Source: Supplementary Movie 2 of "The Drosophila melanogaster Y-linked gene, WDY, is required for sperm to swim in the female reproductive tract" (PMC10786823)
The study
The authors use CRISPR to make deletions in WDY, a protein-coding gene on the Y chromosome, and examine sperm from the mutant males in the male and female reproductive tracts.

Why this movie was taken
It shows sperm from WDY mutant males; a companion movie shows control males. The seminal vesicle of a male 2–5 days after eclosion was torn open in a 15 µl drop of PBS on a glass slide, releasing the sperm. It is a single brightfield view (50× objective) with no fluorescent marker or colour code; the methods describe filming around the edges of the sperm mass and measuring sperm tails there. Which of the three mutant alleles was used is not stated. Clips were recorded at 60 frames per second for about 8 s; this file has 200 frames, its playback timing relative to the recording is not stated, and no clock or scale bar is visible.

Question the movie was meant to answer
Do the tails of sperm from WDY mutant males move once released from the seminal vesicle, and if so, how and how fast?

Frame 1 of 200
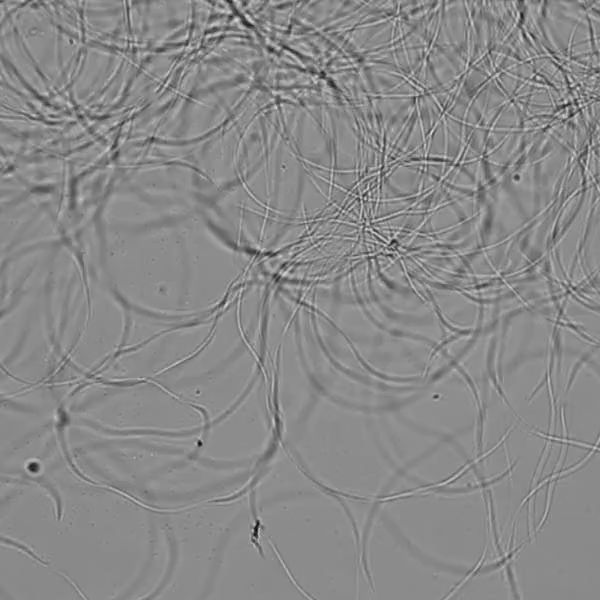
These are mature Drosophila sperm, among the longest known: each is a cell nearly 2 mm long, almost all of it tail, with a needle-thin head of only about 10 µm. Inside the tail, dynein motors slide the microtubules of an axoneme that runs alongside two giant mitochondrial derivatives, and regulated sliding bends the tail into travelling waves. In wild-type males, sperm coil in the seminal vesicle until mating, then use this beating in the female to reach her storage organs. Tearing the vesicle into saline bypasses mating and asks whether tails lacking normal WDY, a Y-linked gene, can still generate and propagate bends.

The mutant males have evidently made long, slender sperm that reached the vesicle, so the loss of WDY has not abolished tail elongation or release from the testis. Toward the sperm mass the tails cross in a dense tangle; at its edge they splay into broad arcs and loose bundles, some with shallow ripples along them. These ripples could be active bends or shapes held passively by stiff, entangled tails. Axoneme structure cannot be resolved here, and one frame cannot show motility: the test is whether bends travel along a tail while its neighbours stay put.

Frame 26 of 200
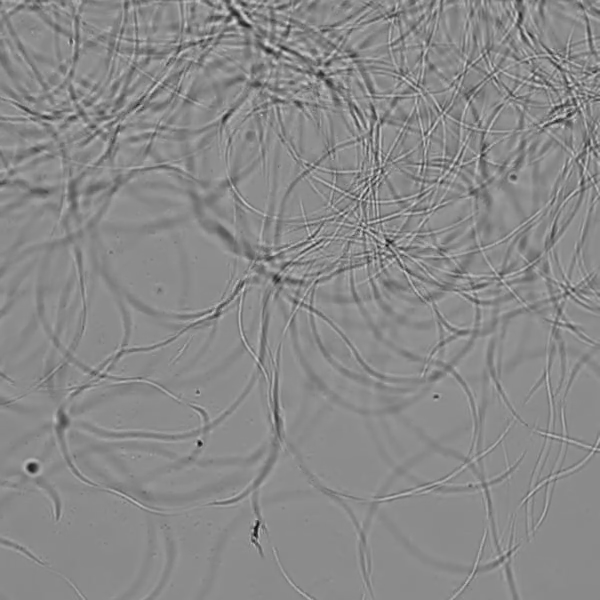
The mutant tails are beating, both in the crowd and at the free edge. Beside the main junction a thick bundle bows and then contracts to a short dark stretch, at about frames 15 and 25, so each swing takes roughly ten frames. Settled specks stay exactly in place, and the mass as a whole has scarcely shifted, so this back-and-forth is not drift of the preparation. Repeated reversal is what dynein produces by switching microtubule sliding from one side of the axoneme to the other, so loss of WDY leaves axonemes that can still bend.

Sparser tails at the edge show it more clearly. One long tail outside the dense crossing swings at frames 8, 17 and 25, and its bend shifts along it away from the mass. A paler tail beside the open space arches and flattens at about the same pace, while an arc just outside the dense crossing quivers about twice as fast. These tails have few neighbours to tug them, so their own motors probably drive them. Two large loops at the other side of the edge hold their shape, so the activity is uneven.

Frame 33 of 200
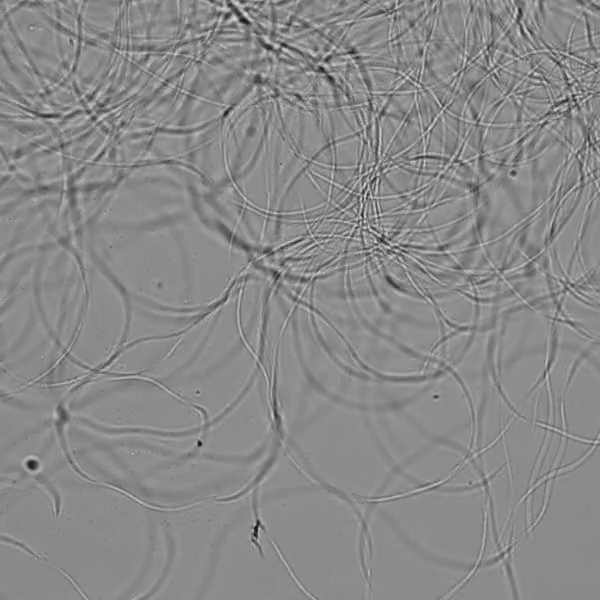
The mutant tails keep bending while the whole sperm mass shifts slightly. From frame 26 to 33 the crowd, its edge loops and a round particle among them all move back together, away from the free edge, while specks stuck to the glass do not move. Flow or a tug on the mass is therefore carrying the tails, and small changes of position here should not be read as beating.

The beat shows in changes of shape on top of that shift. The thick bundle beside the junction goes from a short dark stretch to a longer bow and begins to darken again, continuing its swing of about ten frames. Where many tails cross, strands draw together and some sharpen or blur, which suggests that they also move in depth. Dynein-driven sliding in at least some axonemes remains the most likely source of these changes.

Outside the crowd the pale tail beside the open space is flexing less strongly than in the first frames, while the long edge tail outside the dense crossing still bends. Neighbours may add some pull through shared contacts, but the reversing shapes are not explained by a shift common to the whole field.

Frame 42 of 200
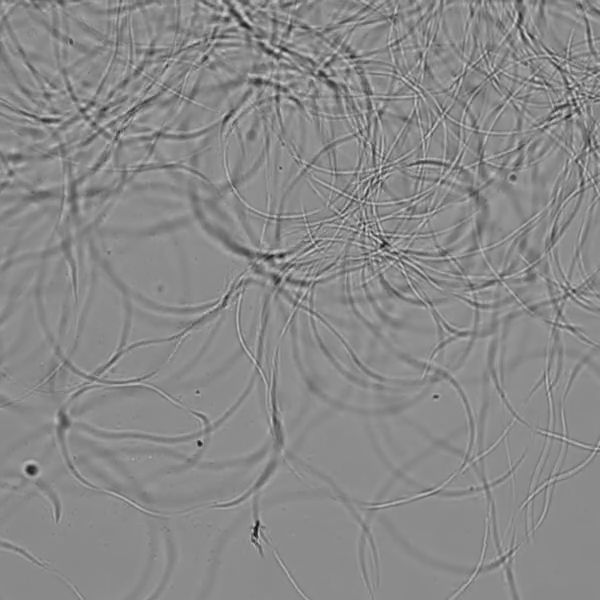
The mutant sperm mass now starts to slide as a body toward the free edge, and its tails go on beating as it moves. From frame 33 to 42 the dense region, the outer loops and a round particle all advance by a similar amount, past specks that stay stuck to the glass. Such a uniform shift looks like flow or relaxation of the released mass; nothing here shows that the tails are propelling it.

Force that reverses shows in shape. The thick bundle beside the junction contracts to a short dark stretch at about frames 36–37 and bows again by 41–43, while the thinner arch beside it flattens and rises at about the same time. In a beating axoneme, bends reverse when dynein activity switches sides, so this swing fits active beating. It also follows earlier swings at a similar spacing, which makes elastic recoil from one tug unlikely, although the shared timing could mean that the strands are mechanically coupled.

Further out, a curved tail straightens and its lower stretch fades, probably because it tilts out of focus. The pale tail beside the open space bends only weakly in these frames, so the strength of beating varies with time even in one tail.

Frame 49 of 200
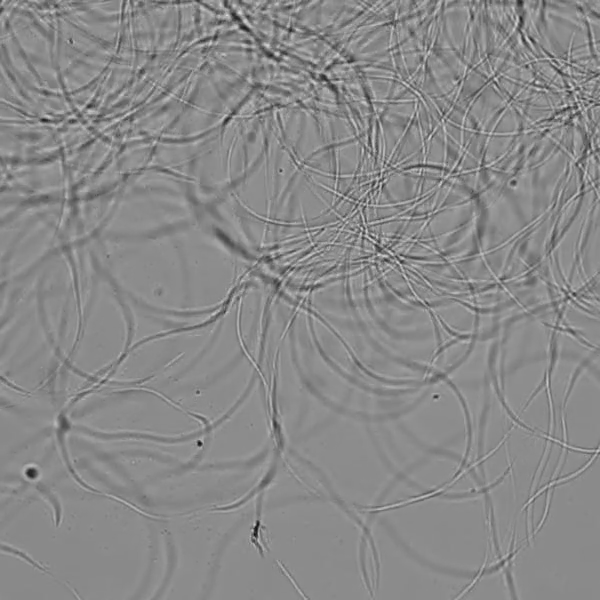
The mutant tails are bending out of the plane of view as well as within it, while the whole mass continues to slide toward the free edge. The thick bundle that had bowed into the open space contracts to a short dark stretch by frames 47–49; its near part sharpens while its far end blurs away, as expected if the bundle tilts in depth. This comes about ten frames after the last contraction, so the swing is being repeated in three dimensions. Over the same frames one side of a neighbouring loop fades and the adjacent thin arch flattens, so these touching strands seem mechanically coupled.

Across the open space, a tail that ended abruptly comes into focus progressively further along its length. A bend passing along it would look like this, but so would the whole segment lifting.

The outer loops keep their shape but not their place: they are carried along with the crowd and with a suspended particle, while specks on the glass stay put. At the edge, the long tail outside the dense crossing still bends as it is carried. Dynein-driven bending therefore continues on top of a passive-looking drift.

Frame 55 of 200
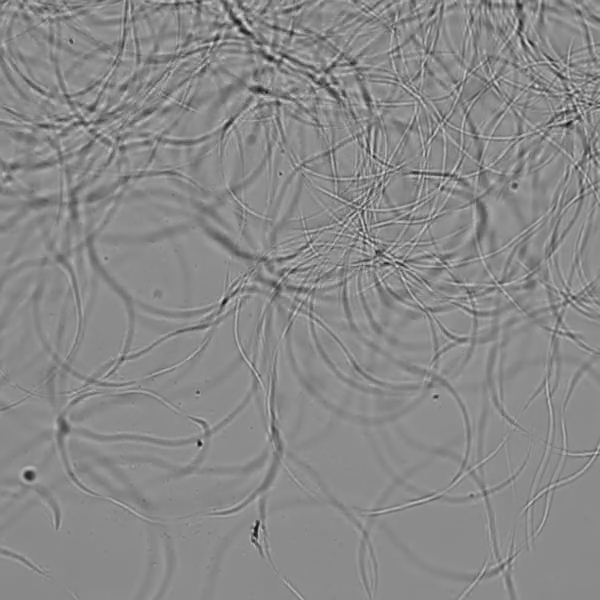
The mutant tails keep generating bends, and the thick bundle beside the junction runs through part of another swing: it is a short dark stretch at frame 49 and lengthens into a bow that reaches the junction by about frames 54–55. Coming after contractions about ten frames apart, this repetition favours dynein-driven oscillation over recoil from a single tug, which should die away, though a beating neighbour could be driving this bundle.

Several slower changes need more care, because the whole mass is still sliding toward the free edge past the specks stuck to the glass. A short arch deeper in the mass flattens, a curved tail crossing the clear space becomes nearly straight, and the lower stretch of the large loop fades, probably as it tilts in depth; the drift may be stretching or tilting these strands.

The tail that seemed to end in open space is now in focus up to the junction. A bend travelling along it or simple lifting could both do this. The outer loops hold their shape while they are carried with the crowd, but the long tail outside the dense crossing goes on bending, so the edge is not passive.

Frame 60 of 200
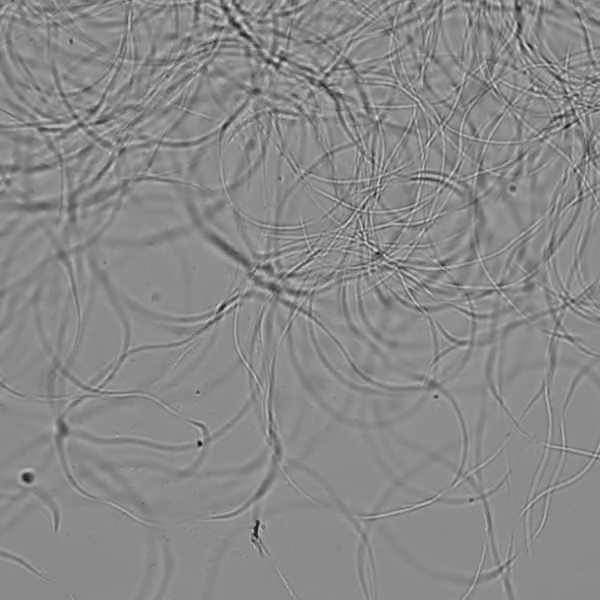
The mutant tails are still exerting force, in the crowd and at the free edge alike. Near the edge, the long tail outside the dense crossing swings with a peak at about frame 59, roughly eight frames after the last, and keeps this pace although it has few neighbours to pull it. Its own dyneins are therefore probably bending it, although its other end may still be held in the mass.

The thick bundle beside the junction blurs and fades at about frames 56–58, then sharpens and straightens until it lines up with strands across the junction, as expected from its continuing swing of about ten frames partly in depth. Deeper in the mass, a paired arch opens into two strands as its darker side fades.

All this rides on the slide of the whole mass toward the free edge, which carries loops, tails and a suspended particle past the stuck specks. Steeper or straighter edge tails that do not swing back could simply have been carried or stretched. A tail spanning the clear space loses focus from its far end, leaving a short stretch near the junction; tilting or a bend in depth could explain it.

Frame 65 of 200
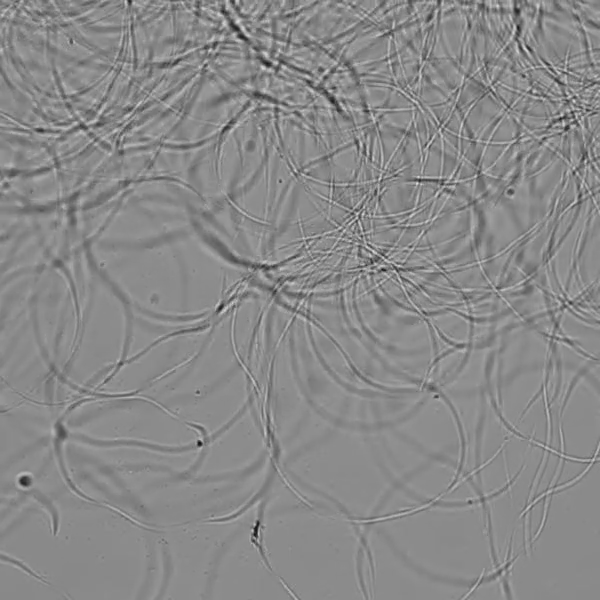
The mutant tails are still bending actively as the slide of the mass nears its end. The thick bundle beside the junction leaves its straight alignment and bows over several frames, until its inner end sweeps smoothly into different strands of the mass at about frames 65–66; this is half of the swing it has been making about every ten frames. Deeper in the crowd, a short dark arch does the reverse and flattens. Opposite changes in nearby strands while specks on the glass stay fixed fit dynein-driven bending, but they could be separate axonemes or different parts of one long strand, and contacts still transmit force.

In the clear space, a tail reduced to a short stretch comes back into focus further from the junction, and the wavier tail beside it shifts its curve. If this is the strand that faded earlier, it is rising and tilting repeatedly.

Near the free edge, a nearly straight tail becomes a smooth bow, and the paler tail beside the open space is bending strongly again after a weaker spell. The large outer loops keep their shape, but like everything not stuck to the glass they are carried a little further outward.

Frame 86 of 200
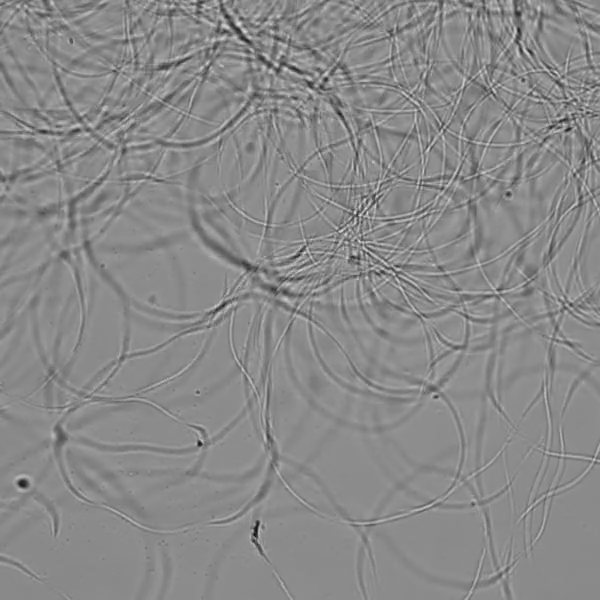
The mutant tails keep a steady rhythm, and it can be timed: the thick bundle beside the junction bows at about frames 65, 74–75 and 84–85, contracting to a shorter, darker stretch between bows, so a cycle takes 9–10 frames. Repetition without damping means that energy is still being supplied, most likely by dynein sliding axonemal microtubules.

A bend can now be followed along a single tail. A pale, slightly out-of-focus tail crosses the open space outside the dense crossing, toward the free edge. Its hump rises at the end nearer the mass at about frame 78 and moves outward along it over the next few frames. The long edge tail next to it swings at frames 68, 76 and 85. These are waves that travel, not twitches in place, and they run away from the crowd, although I cannot tell which end of the tail carries the head.

The thin arch facing the bundle moves at about the bundle's pace, so one strand may be pulling the other, or both may belong to one structure. The slide of the whole mass has nearly stopped, so these shape changes are not drift. No tail advances out of the mass.

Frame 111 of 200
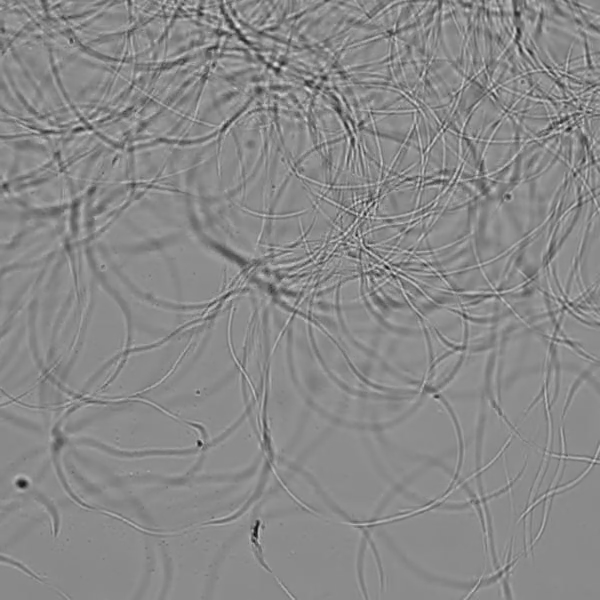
The mutant tails keep beating without fading, so some axonemes still convert ATP into bends. The thick bundle beside the junction repeats bow and contraction about every ten frames, as before. At the free edge the pale tail beside the open space swings at about frames 87, 96 and 106, and the long tail next to it about every eight to nine, so several tails beat at similar but not identical rates.

The pale tail also shows how a bend moves. Points further from the mass reach their peak later, by about two and a half frames over the stretch that can be followed, and the swing is at least as large at the outer end. A tail merely shaken at its base should damp along its length, so its own dyneins probably keep feeding the wave as it travels outward.

Deeper in the mass, a bundle ends up splayed into fine strands, so its tails are not locked together, and another beyond the dense crossing alternates between flatter and arched. A smooth arch at the inner border becomes kinked at about frames 109–112 and is domed before and after, which is one phase of its beat. The large outer loops mainly hold their shape.

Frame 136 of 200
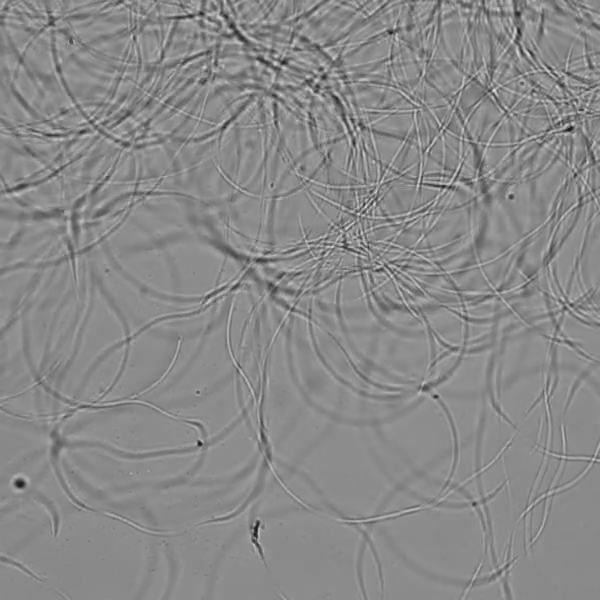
The mutant tails sustain a regular beat, so at least some axonemes still switch dynein-driven sliding repeatedly. At the free edge the pale tail swings at about frames 116, 125 and 135, a cycle of 9–10 frames, and each bend passes outward along it before the next begins. The thick bundle beside the junction keeps nearly the same pace, bowing at about frames 119–120 and 136 and at a point between. One cycle is roughly 6 per second if every recorded frame was kept, or 2.5 if the file spans all 8 s.

Not every tail shares this pace. The arc just outside the dense crossing quivers about every four to five frames, roughly twice as fast, so tails in one mass beat independently enough to keep different frequencies. A pale loop further inside the mass extends, shortens and extends again.

The arch at the inner border is smooth again, so its kink was transient. In the clear space, a tail again loses focus toward the junction while the wavy one beside it straightens. Most large outer loops hold their shape. Bends therefore travel along at least one tail, but no tail moves out of the mass.

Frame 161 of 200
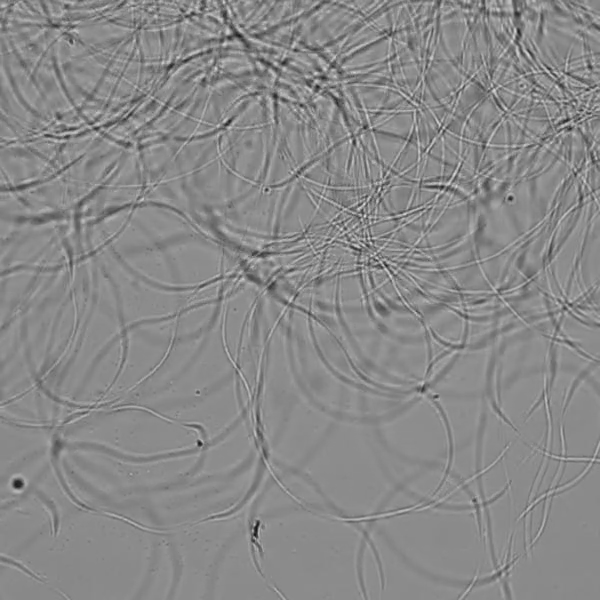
The mutant tails are still beating at their earlier pace, so some axonemes still have ATP and working dynein. The thick bundle beside the junction straightens into a dark line at about frames 148 and 157 and bows between and after, again 9–10 frames apart. When bowed, as at frame 161, it runs smoothly into the neighbouring arch, whose crest moves with it; this continuity favours one long strand or bundle bending over a pair pulling on each other.

At the free edge the travelling bend is plain. In the pale tail outside the dense crossing, a hump that begins nearer the mass at about frame 148 moves steadily outward until about frame 154, and the next follows about ten frames after the last. In the long tail beside it, a dark stretch where the tail dips through focus also slides outward between about frames 151 and 156. This wave therefore has depth, as a three-dimensional bend would.

Deeper in the mass, the pale loop still cycles between extended and short. In the clear space, a tail again comes into focus toward the junction. The large outer loops stay put, so active and nearly still tails lie side by side.

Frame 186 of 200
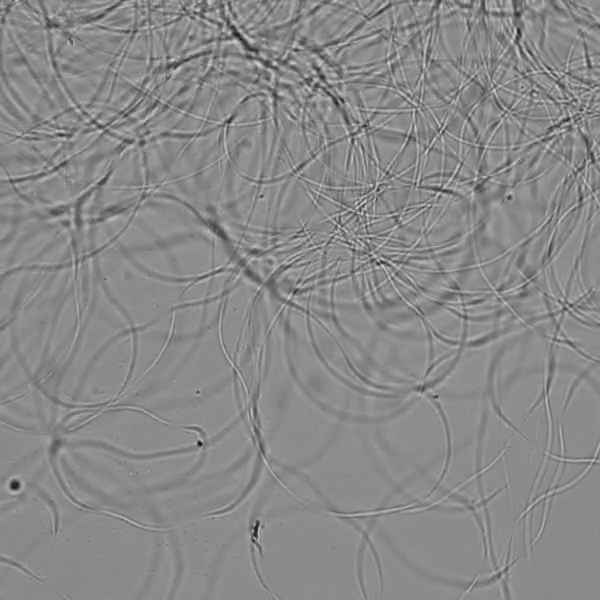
The mutant tails continue the same regular switching. Where the long arch meets the dense crossing, its strand alternately curves into the mass and straightens into a thick line along its neighbours, straight at about frames 167, 176–177 and 186. Each full swing takes 9–10 frames, and that repeated return fits dynein driving bends in opposite directions.

The edge tails agree. The pale tail outside the dense crossing peaks at about frames 163, 172 and 184, with bends running outward along it, and the long tail beside it swings about every eight to nine frames. The arc near the crossing quivers at about twice this rate. Beats this well separated from the frame rate are unlikely to hide a faster one in the same tails. Similar pace in unconnected-looking tails suggests a common beat frequency, although fluid and contacts could also couple them.

Other strands change more slowly. A dark branch deeper in the mass lengthens until it reaches the neighbouring strand crossing, probably by tilting into focus, and a wavy tail in the clear space shifts its curve. The large outer loops stay anchored. Bends travel along tails, yet none of the tails advances out of the mass.

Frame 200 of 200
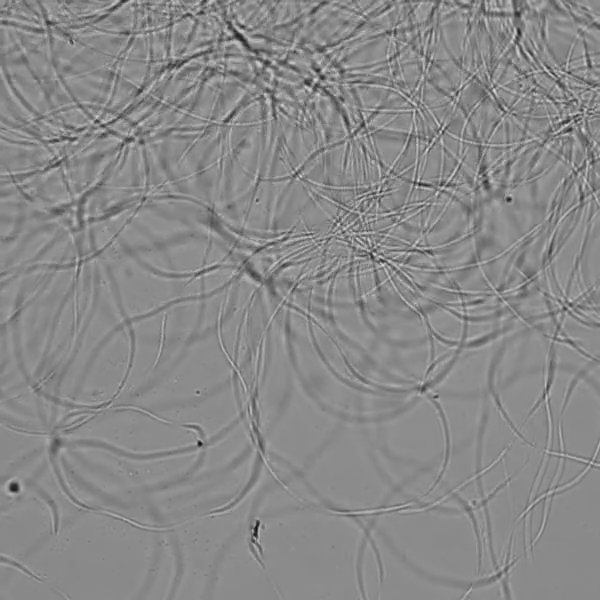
The mutant tails are still beating when the recording ends, so losing normal WDY leaves at least some axonemes able to switch dynein-driven sliding repeatedly. At the junction, the thick line again gives way to a strand curving into the mass, at about frames 191 and 200, which keeps the swing of 9–10 frames. Deeper in the dense crossing, a short arch turns into a flat dark line and bows again, while a neighbouring strand darkens at the same two moments. These sites may be mechanically coupled or beating at similar rates.

At the free edge, the pale tail makes another large swing at about frames 193–195, and the long tail beside it peaks at about frame 192, so neither has slowed noticeably. In the clear space, a long curved tail is reduced to a short, straighter focused stretch, probably because its ends tilt in depth. The large outer loops stay anchored.

The mutant tails are therefore motile, and at least two edge tails carry bends outward from the mass. What is missing is net progress: no tail leaves the crowd, though entangled sperm may be unable to show it. Judging any slowing requires the control movie.

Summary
Drosophila sperm move by bending a tail nearly 2 mm long: dynein slides axonemal microtubules, and switching between opposite sides reverses each bend. In this movie tails from WDY mutant males beat from the first frame to the last. A thick bundle at the main junction bows and contracts about every 10 frames throughout, partly by tilting in depth. At the free edge, a long tail outside the dense crossing swings every 8.4 frames on average, a paler tail about every 9.6 frames, with a weaker spell around frames 30–60, and an arc near the crossing every 4–5 frames. In the pale tail each bend can be followed moving outward from the mass, for example at frames 78–83 and 148–154. Separately, the whole sperm mass and a suspended particle moved back slightly at frames 26–33, then slid toward the free edge by about 4% of the field's width, mostly at frames 33–70, while specks on the glass stayed fixed. Some large outer loops kept their shape. No tail progressed out of the mass.

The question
Largely answered. Tails from WDY mutant males do move after release, by regular bending waves that travel along the tail, at least in two edge tails. The waves run away from the crowd; which end carries the head is not visible. Beats of 8.4–9.6 frames would be 6–7 per second if every recorded frame was kept, or 2.5–3 if the file spans 8 s; the fastest arc would be about double that. In the companion control movie, the two best-resolved edge tails beat about every 3.3 frames, though other sites there take 6–10. If both files were saved at the same rate, these mutant tails beat roughly two to three times more slowly. With one movie of each and a few chosen tails, this is an indication, not a measurement of the population. In another study, beat frequency of control sperm from the seminal vesicle averaged about 6 per second, in a different saline (PMC5765343).

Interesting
Tails in one mass keep different beat rates: about 4–5 frames for one arc and 8–10 for most others (frames 1–200). Mutant axonemes may vary in how much dynein force they produce, or contact with neighbours may slow some. The difference is clear, the cause is not. Diluting single sperm from both genotypes, or reactivating demembranated tails with ATP, would separate these.

Bends travel and yet no tail escapes (frames 78–200). Entanglement may hold the tails, or the wave may be too weak to pull them free. Confidence is low, because control tails in the companion movie are also still attached to their mass. Following single sperm in the female tract would tell; in other work beat frequency rises after transfer to the uterus (PMC3098850), and a mutant failing to speed up there could be stranded.

The whole mass slides outward past settled specks (frames 33–70) without a change in the beat large enough to explain it. Flow or relaxation after tearing the vesicle is the likely cause, but collective pushing is possible. The shift is certain, the cause a guess. Tracer beads and dynein inhibition would distinguish them.

